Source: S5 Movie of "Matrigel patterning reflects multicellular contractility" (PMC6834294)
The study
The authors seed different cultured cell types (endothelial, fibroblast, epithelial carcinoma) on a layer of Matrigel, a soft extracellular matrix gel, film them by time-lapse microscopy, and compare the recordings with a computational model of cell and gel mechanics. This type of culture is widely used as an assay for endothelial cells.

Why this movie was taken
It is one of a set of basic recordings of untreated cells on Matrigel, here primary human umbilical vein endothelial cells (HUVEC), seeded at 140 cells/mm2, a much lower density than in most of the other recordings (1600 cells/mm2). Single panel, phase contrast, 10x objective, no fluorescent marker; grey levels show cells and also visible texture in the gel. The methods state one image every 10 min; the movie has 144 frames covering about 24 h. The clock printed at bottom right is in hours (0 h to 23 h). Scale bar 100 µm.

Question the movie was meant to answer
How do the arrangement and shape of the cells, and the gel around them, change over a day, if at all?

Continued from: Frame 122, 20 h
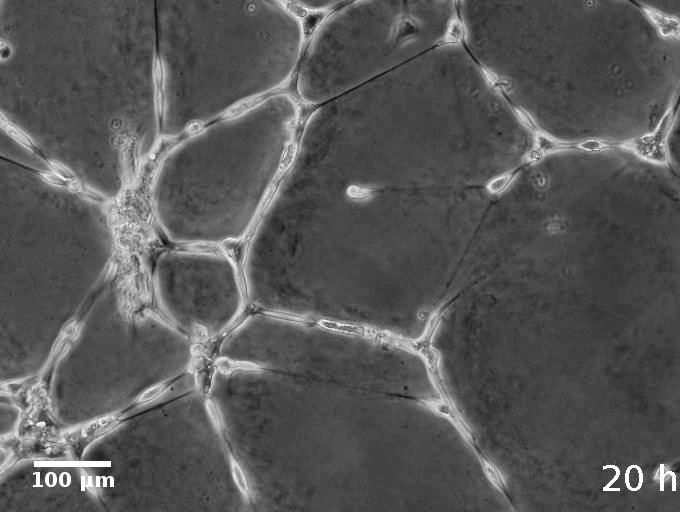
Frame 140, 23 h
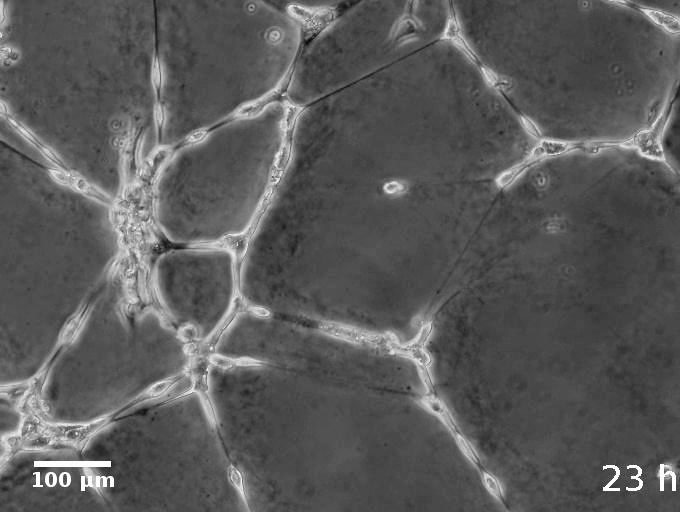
The HUVECs lose again the cord repaired by 20 h. From about 21 h, over roughly an hour, the cell beside the inner mesh shrinks to a small oval stub at its junction, facing a granular, vesicle-filled segment that is probably damaged. My "repair" was therefore short-lived. A broad dark band fills the gap along the cord's old course. It could be matrix compacted or grooved by earlier traction, or a flattened cell remnant. The right junction and the gel beside it move nearly 20 µm inward, mostly before the gap opens. Afterwards they creep only a few micrometres further, then ease back about 5 µm, as expected if the pull weakens while the gel keeps most of its deformation.

Elsewhere, cells keep collecting at nodes: those at the upper right draw into a dense, granular body, and the cord below the top node is left as a thin, dark strand. The right-central cell slides about 50 µm toward the far wall, then rounds up as its thread fades, so it stays mobile but is poorly attached.

After a day the mesh persists, coarsened and partly deteriorating, over gel that the cells have visibly dragged toward their cords.

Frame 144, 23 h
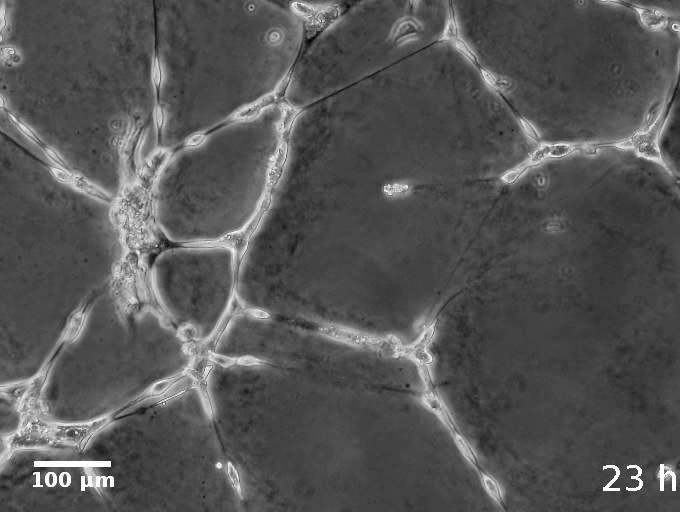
The HUVECs keep the network's layout over these last 40 minutes, while damage appears in individual cells. The right-central cell, still smooth and round at first, turns knobbly within about 10 minutes, then stretches into a granular, bright-beaded body without travelling far. This fits apoptotic blebbing after prolonged poor adhesion, but it recovered from a similar state before, so death remains probable rather than certain. Its track to the far wall is visible, so my "thread fades" did not mean the link was lost.

Below the lower node, a small bright body appears beside a spindle cell, which narrows, possibly shedding a bleb or meeting floating debris. The cell above it shortens, leaving a thin link.

At the broken main cord, the stub lengthens slightly and shrinks back without reconnecting. The dark band persists, and the right junction and its neighbouring gel shift no more than about 2 µm, consistent with displaced gel holding the ends in place. Whether the band, a matrix track or a cell remnant, carries tension is untested.

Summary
HUVECs grip Matrigel through integrins and pull with actomyosin, and tension along joined cells probably shapes the network. At 0 h they form loose chains around a broad, crowded patch. By about 4 h, processes have bridged the gaps and closed smooth-walled meshes, while the gel beside the right-hand cords has been drawn about 50 µm toward them. Cords then zip together and the patch compacts, first into parallel files (5-8 h), then a compact node (14 h) and a dense, granular column (17-23 h). Junctions are drawn towards it: the inner mesh's lower right junction moves roughly 110 µm between 4 and 23 h. The mesh shifts with it and becomes shorter but hardly narrower. Meanwhile cells divide, round and respread within thin cords. Links also fail or recruit cells: the upper left gap is bridged at 11 h, whereas the right main cord breaks at about 18 h, rejoins by 20 h and fails again from about 21 h. From about 10 h, granular and blebbed cells suggest increasing damage, mostly at crowded nodes.

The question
For the cells, the answer is clear: sparse, spread HUVECs become elongated cells in a closed network within hours (0 and 4 h). The network coarsens (8 and 14 h) and persists with broken links and granular nodes at 23 h. Low density therefore does not prevent network formation in this field, though local crowding was high in the patch.

For the gel, the answer is also clear in direction: it moves with the cells. Texture beside the right cord travels about 50 µm inward in the first 4 h and a further 65-80 µm by 23 h, while gel roughly 100 µm farther out hardly moves. Motion is fastest during network assembly, slows, then picks up around the cord's repair (19-21 h). Debris that stays put does not contradict this; it is out of focus and probably outside the moving layer. Earlier bead tracking likewise found that HUVECs recruit Matrigel beneath their networks (PMC6327038). What remains open is the local structure: streaks between facing tips (4 and 8 h) and dark tracks under lost links (23 h) suggest alignment or compaction, but cell remnants could look similar.

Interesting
1. HUVECs reconnect along earlier lines (upper left gap at 11 h, right cord at 20 h). Lasting tracks may guide repair. Confidence is high for the reuse and low for its material. Laminin or collagen IV staining with a membrane label would separate matrix from cell remnants; laser-cutting links would test guidance.

2. Junctions and gel drift inward together for hours, yet spring back only about 6 µm when the main cord breaks (18 h). The matrix may yield permanently, as bead tracking after cell lysis indicated (PMC6327038), or other cords may hold the load. Confidence is high for the shared drift and small recoil, and low for the cause here. Embedded beads, laser ablation and blebbistatin would help distinguish these.

3. HUVECs round and respread inside cords, and some divide (7 h) without breaking the network. Junctions or retraction fibres may preserve continuity through mitosis. Confidence is fairly high for the 7 h division and low for the mechanism. H2B and VE-cadherin reporters would test it, and a caspase reporter would separate rounding from death.

